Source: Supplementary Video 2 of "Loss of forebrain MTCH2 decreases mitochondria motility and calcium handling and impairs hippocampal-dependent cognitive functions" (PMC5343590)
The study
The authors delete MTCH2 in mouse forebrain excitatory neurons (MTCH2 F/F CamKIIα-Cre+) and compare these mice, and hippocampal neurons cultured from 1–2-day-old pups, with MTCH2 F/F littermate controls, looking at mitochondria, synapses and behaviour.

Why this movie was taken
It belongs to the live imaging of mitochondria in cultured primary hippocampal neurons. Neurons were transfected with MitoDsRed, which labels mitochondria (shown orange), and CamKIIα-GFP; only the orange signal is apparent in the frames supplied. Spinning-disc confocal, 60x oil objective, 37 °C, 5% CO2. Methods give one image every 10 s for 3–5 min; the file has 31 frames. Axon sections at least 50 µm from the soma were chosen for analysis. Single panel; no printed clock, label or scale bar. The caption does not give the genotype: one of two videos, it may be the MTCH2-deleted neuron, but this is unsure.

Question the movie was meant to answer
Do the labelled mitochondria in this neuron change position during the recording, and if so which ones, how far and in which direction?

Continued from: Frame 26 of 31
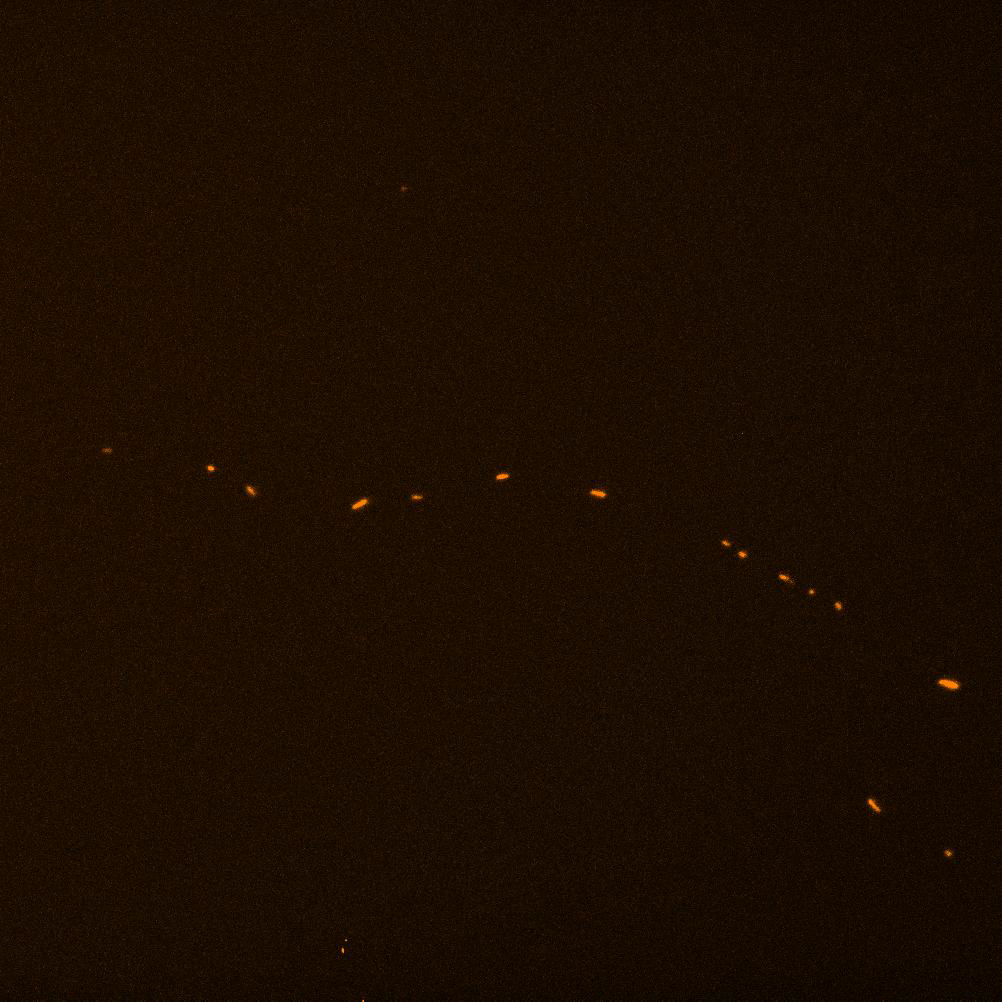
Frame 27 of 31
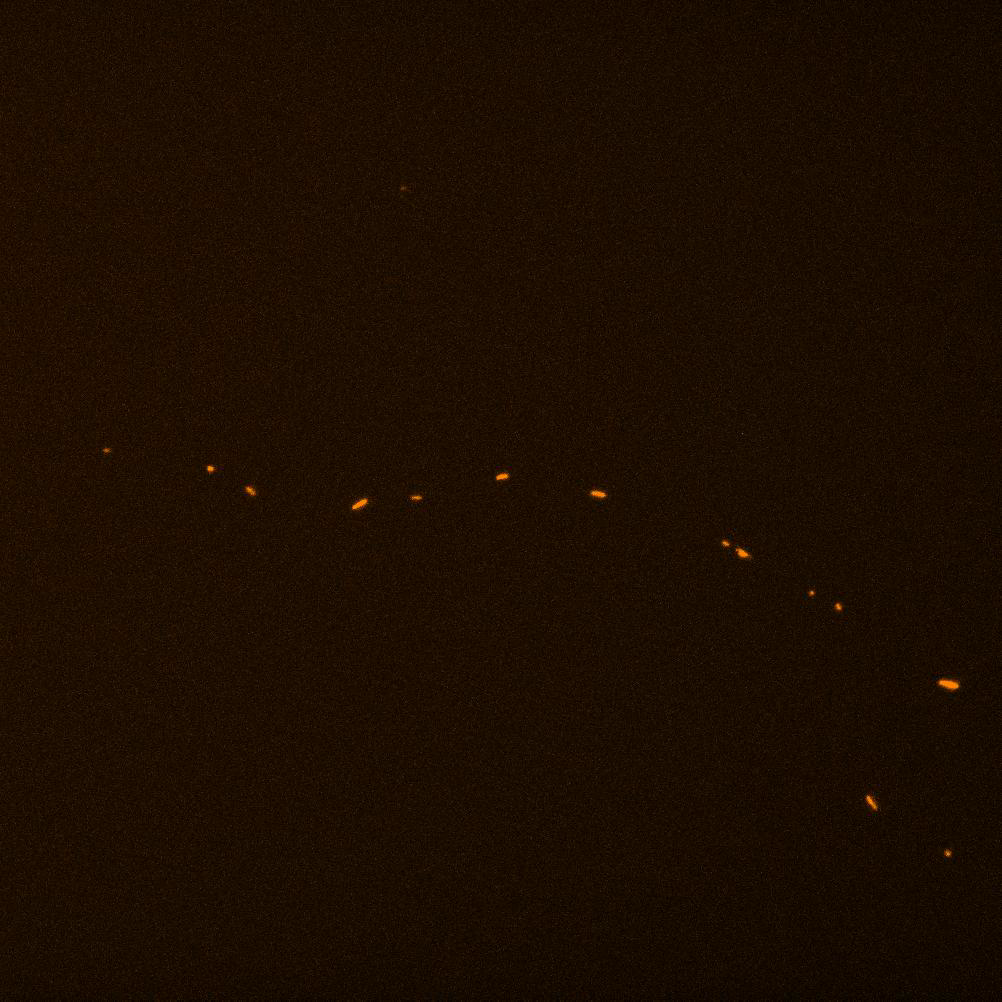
The travelling mitochondrion makes its fastest step so far and reaches the nearer member of the next docked pair. Between 250 and 260 s it vanishes from the open stretch behind the pair, and that nearer dot becomes a larger, longer spot, so the traveller has covered roughly two lengths of the largest mitochondrion in 10 s. Its direction is unchanged, which fits a sustained run by one motor type along a clear stretch of microtubule.

The enlarged spot stays centred on the docked dot and extends back along the traveller's route, with a slight projection forward, as expected if the two lie side by side. The far member of the pair has not moved and remains separate. Given the earlier passages, temporary overlap is again most likely, but stopping there or fusing is equally compatible with this one frame.

The two dots just passed keep their places, so the run has not dislodged them. The off-line rod only tilts and shifts slightly.

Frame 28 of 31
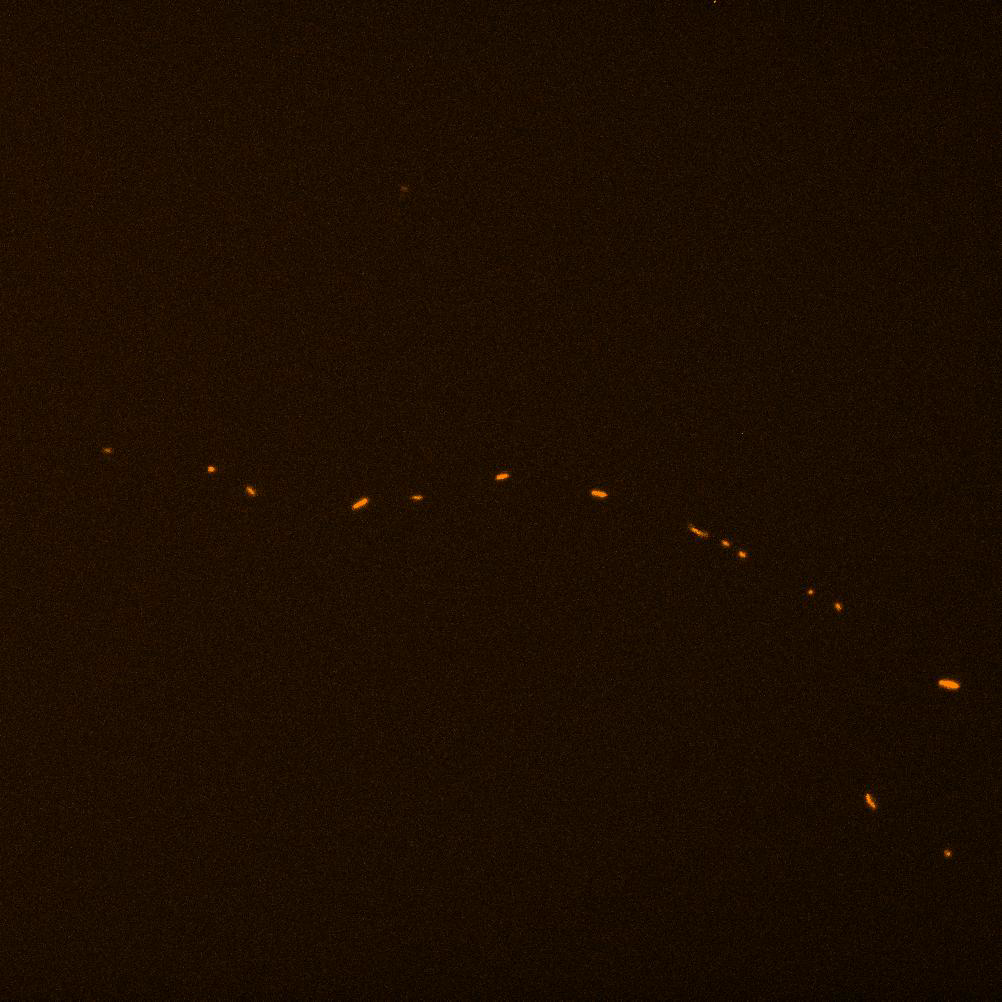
The travelling mitochondrion keeps running and clears both members of the docked pair within one 10 s step. By 270 s it lies just beyond the far member, a little over two lengths of the largest mitochondrion from the pair's nearer dot, so its pace matches or slightly exceeds the previous step. The nearer dot has shrunk back to a small spot in its old place and the far one is unmoved, which rules out a stop or lasting merger there.

It has now passed five parked organelles without displacing them or reversing, which strengthens the case for sliding alongside on a free microtubule track, driven by one motor type; very brief fusion and fission remains possible. It is thin and drawn out along the axon, as in earlier fast phases, consistent with pulling or motion blur.

The off-line rod bends again without travelling, and the rest of the string stays docked, including the rod next in the traveller's path.

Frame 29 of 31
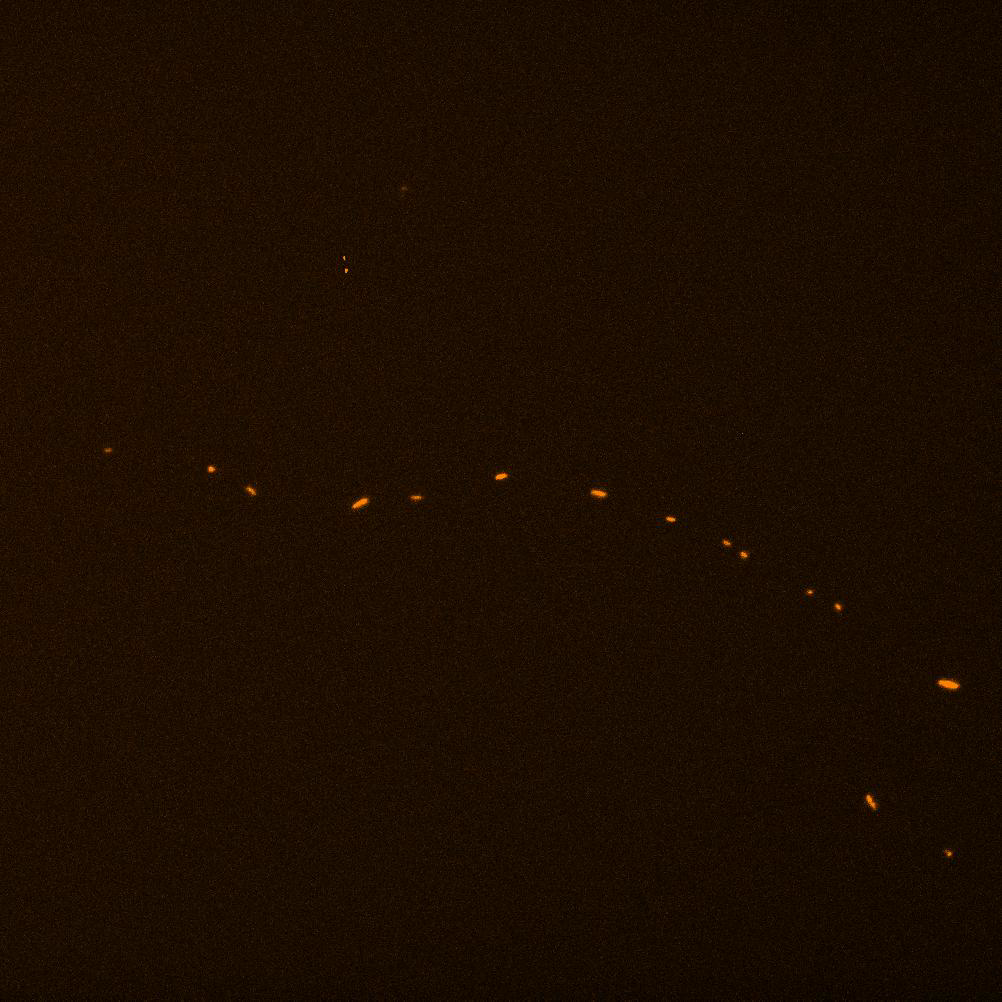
The travelling mitochondrion keeps its direction but eases off and shortens. By 280 s it has left the docked pair well behind, advancing about one and a half lengths of the largest mitochondrion in 10 s, against a little over two in the previous step. Its rear has moved farther than its front, turning the drawn-out organelle into a compact short rod. That repeats the earlier link between slower movement and compact shape, as if the rear catches up when the forward pull relaxes; less motion blur during the exposure would look similar.

It slows in open axon, still about three such lengths short of the next docked rod, so contact with that organelle is not the cause. Fewer engaged motors or a weaker hold on the track is a reasonable guess.

The pair and the rest of the string stay docked, and the off-line rod changes only slightly. Two sharp specks far from the axon are probably detector noise, not new mitochondria.

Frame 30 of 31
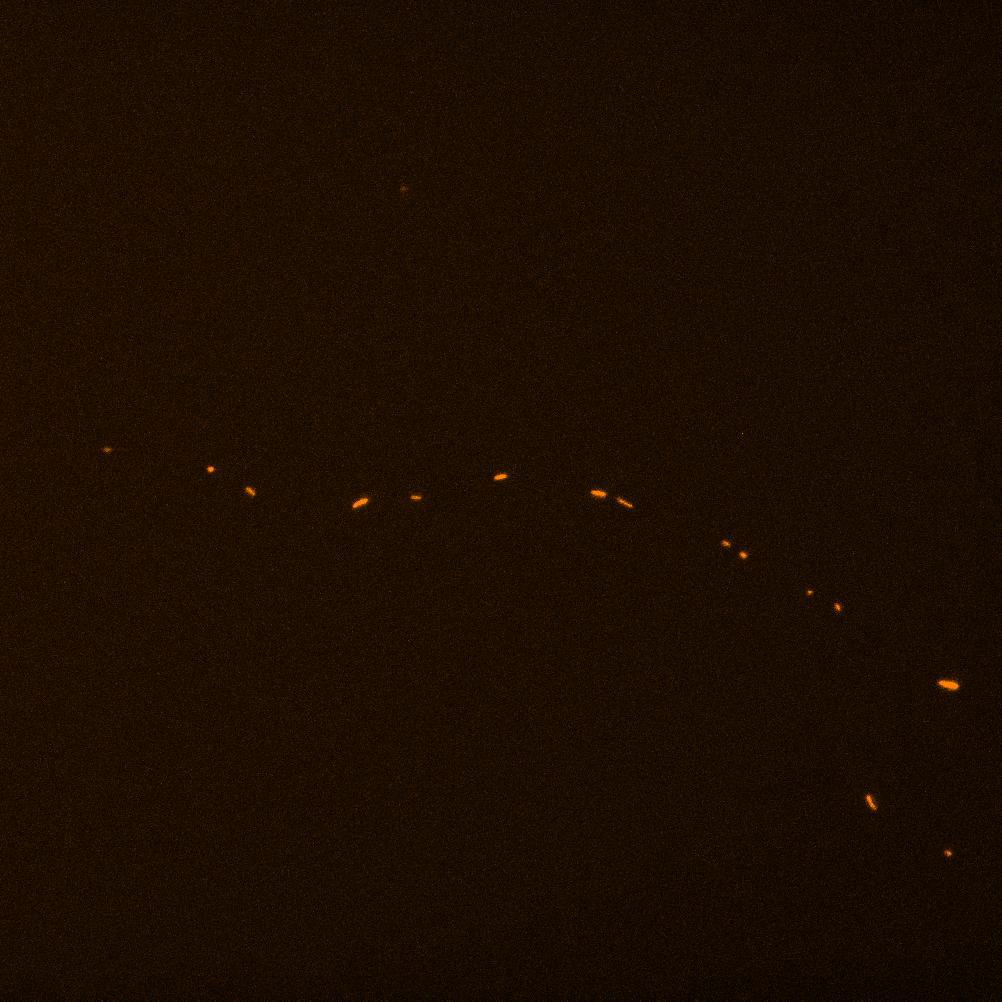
The travelling mitochondrion speeds up again and lengthens, so the slowing at 280 s was only a brief lapse in the pull. By 290 s it has covered a little over two lengths of the largest mitochondrion in 10 s, in the same direction. Its front has gained about half such a length more than its rear, leaving it about twice as long, which again pairs fast movement with a drawn-out shape.

Real stretching by motors near the leading end remains possible, but this frame does not establish it. Blur alone would need an exposure of about 2 s at this average pace, probably long for spinning-disc imaging, yet a fast burst during a shorter exposure could do the same, and the exposure is not given. The organelle looks only slightly thinner, and its width is near what the optics can resolve; because its bright core is clipped in the display, a blurred, dimmer copy would also look narrower.

Its tip lies about half such a length short of the next docked rod, which has not moved or changed shape, so contact has not been made. The other string mitochondria stay docked, and the off-line rod only straightens slightly. The two distant specks are gone, which supports noise.

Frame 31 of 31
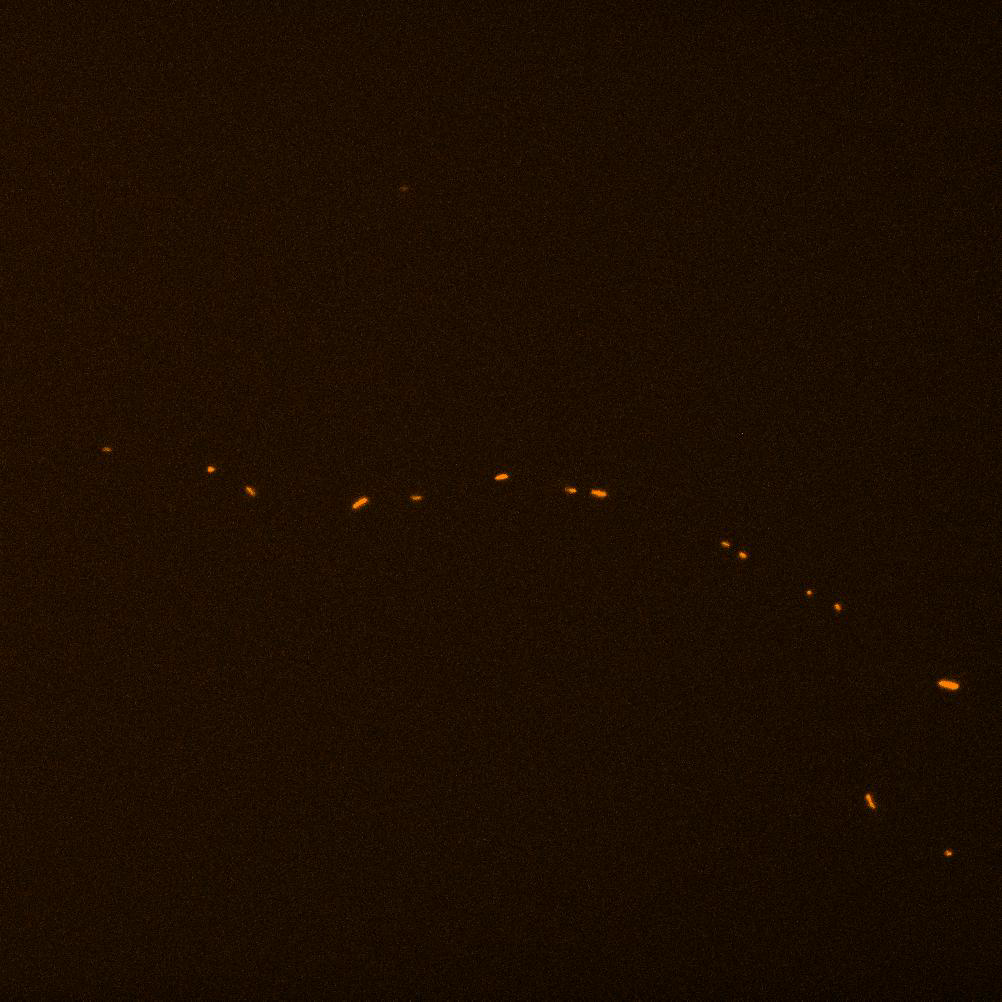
The travelling mitochondrion passes the docked rod without being held there, making its largest step yet: about two and a half lengths of the largest mitochondrion between 290 and 300 s. The rod keeps its place and shape, the sixth parked organelle to do so, so sliding past on a free microtubule track remains the simplest reading; brief fusion and fission could be missed between images.

The traveller ends shorter and more compact, its rear having gained on its front. This weakens my simple pairing of fast movement with stretching, although the motor pull may have eased just before this image.

The others on the string stay docked, and the off-line rod shows only a slight change of shape. Over 300 s, one mitochondrion makes a sustained run, in one direction and in bursts, covering roughly twenty such lengths since overlapping the largest. Transport here is therefore selective rather than absent, but without soma position, genotype or control, neither outward travel nor an MTCH2 effect can be assigned.

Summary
The axon keeps most mitochondria docked while motors carry a single one past them. From other work, kinesin-1 and dynein pull mitochondria along microtubules through Miro/TRAK adaptors (PMC10011603), while anchors such as syntaphilin hold others in place (PMC4930613) to supply ATP and buffer calcium locally. From 0 to 110 s the twelve MitoDsRed-labelled mitochondria on the string keep their order and spacing, apart from small creeps and wobbles. At 120 s a small mitochondrion enters from beyond the largest one and overlaps it at about 140 s. It moves slowly until 170 s, jumps forward by 180 s, nearly stalls from 190 to 210 s, then runs with only a brief easing at 280 s. By 300 s it has passed six docked organelles without displacing them or reversing. Docking is therefore probably controlled organelle by organelle, since the stretch of axon it crosses supports transport while its neighbours stay put. The off-line rod bends and straightens on and off throughout but stays local.

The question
Yes: one mitochondrion travels, and the others do not make sustained runs. The traveller enters at frame 13 and covers about twenty lengths of the largest mitochondrion between frames 15 and 31, always from the largest one toward the middle of the string. Frames 1 and 12 show the docked string before it arrives; frames 16, 24, 28 and 31 trace its progress. The movie answers clearly which one moves and its direction along the axon. It answers distance only in relative terms, without a scale bar, and cannot say outward or return without the soma. The paper's companion video shows a much more crowded string, with several small mitochondria changing place among parked ones. With one recording of each, so different in density and with genotypes not stated here, that contrast cannot show an MTCH2 effect.

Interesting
The traveller passes six docked mitochondria that keep their places and approximate sizes. This could mean sliding past on a separate track, and contact that rarely leads to lasting fusion. In fly axons, moving and parked mitochondria do fuse and divide during such encounters, often with size changes (PMC4705540), and in other cells MTCH2 itself supports fusion (PMC10897490), so the question matters here. I am confident of the passing, less so that no contents were exchanged. Photoactivating matrix GFP in the traveller and imaging every second would test it.

The traveller often lengthens when fast and compacts when slow, which could mean pulling at its leading end. Confidence is low: the last step was fast yet ended compact, its width is near the optical limit, and motion blur or a change of tilt in depth could give the same outline. Shorter exposures in several focal planes, with labelled Miro or TRAK, would test whether it stretches and whether motors cluster at the front.

The off-line rod bends, compacts and straightens, shifts slightly by 230 s, then returns. It could be tethered at one point and tugged, or carried by a flexing neurite; I cannot choose between them. Imaging the GFP-filled neurite alongside it, then removing syntaphilin, would separate these.

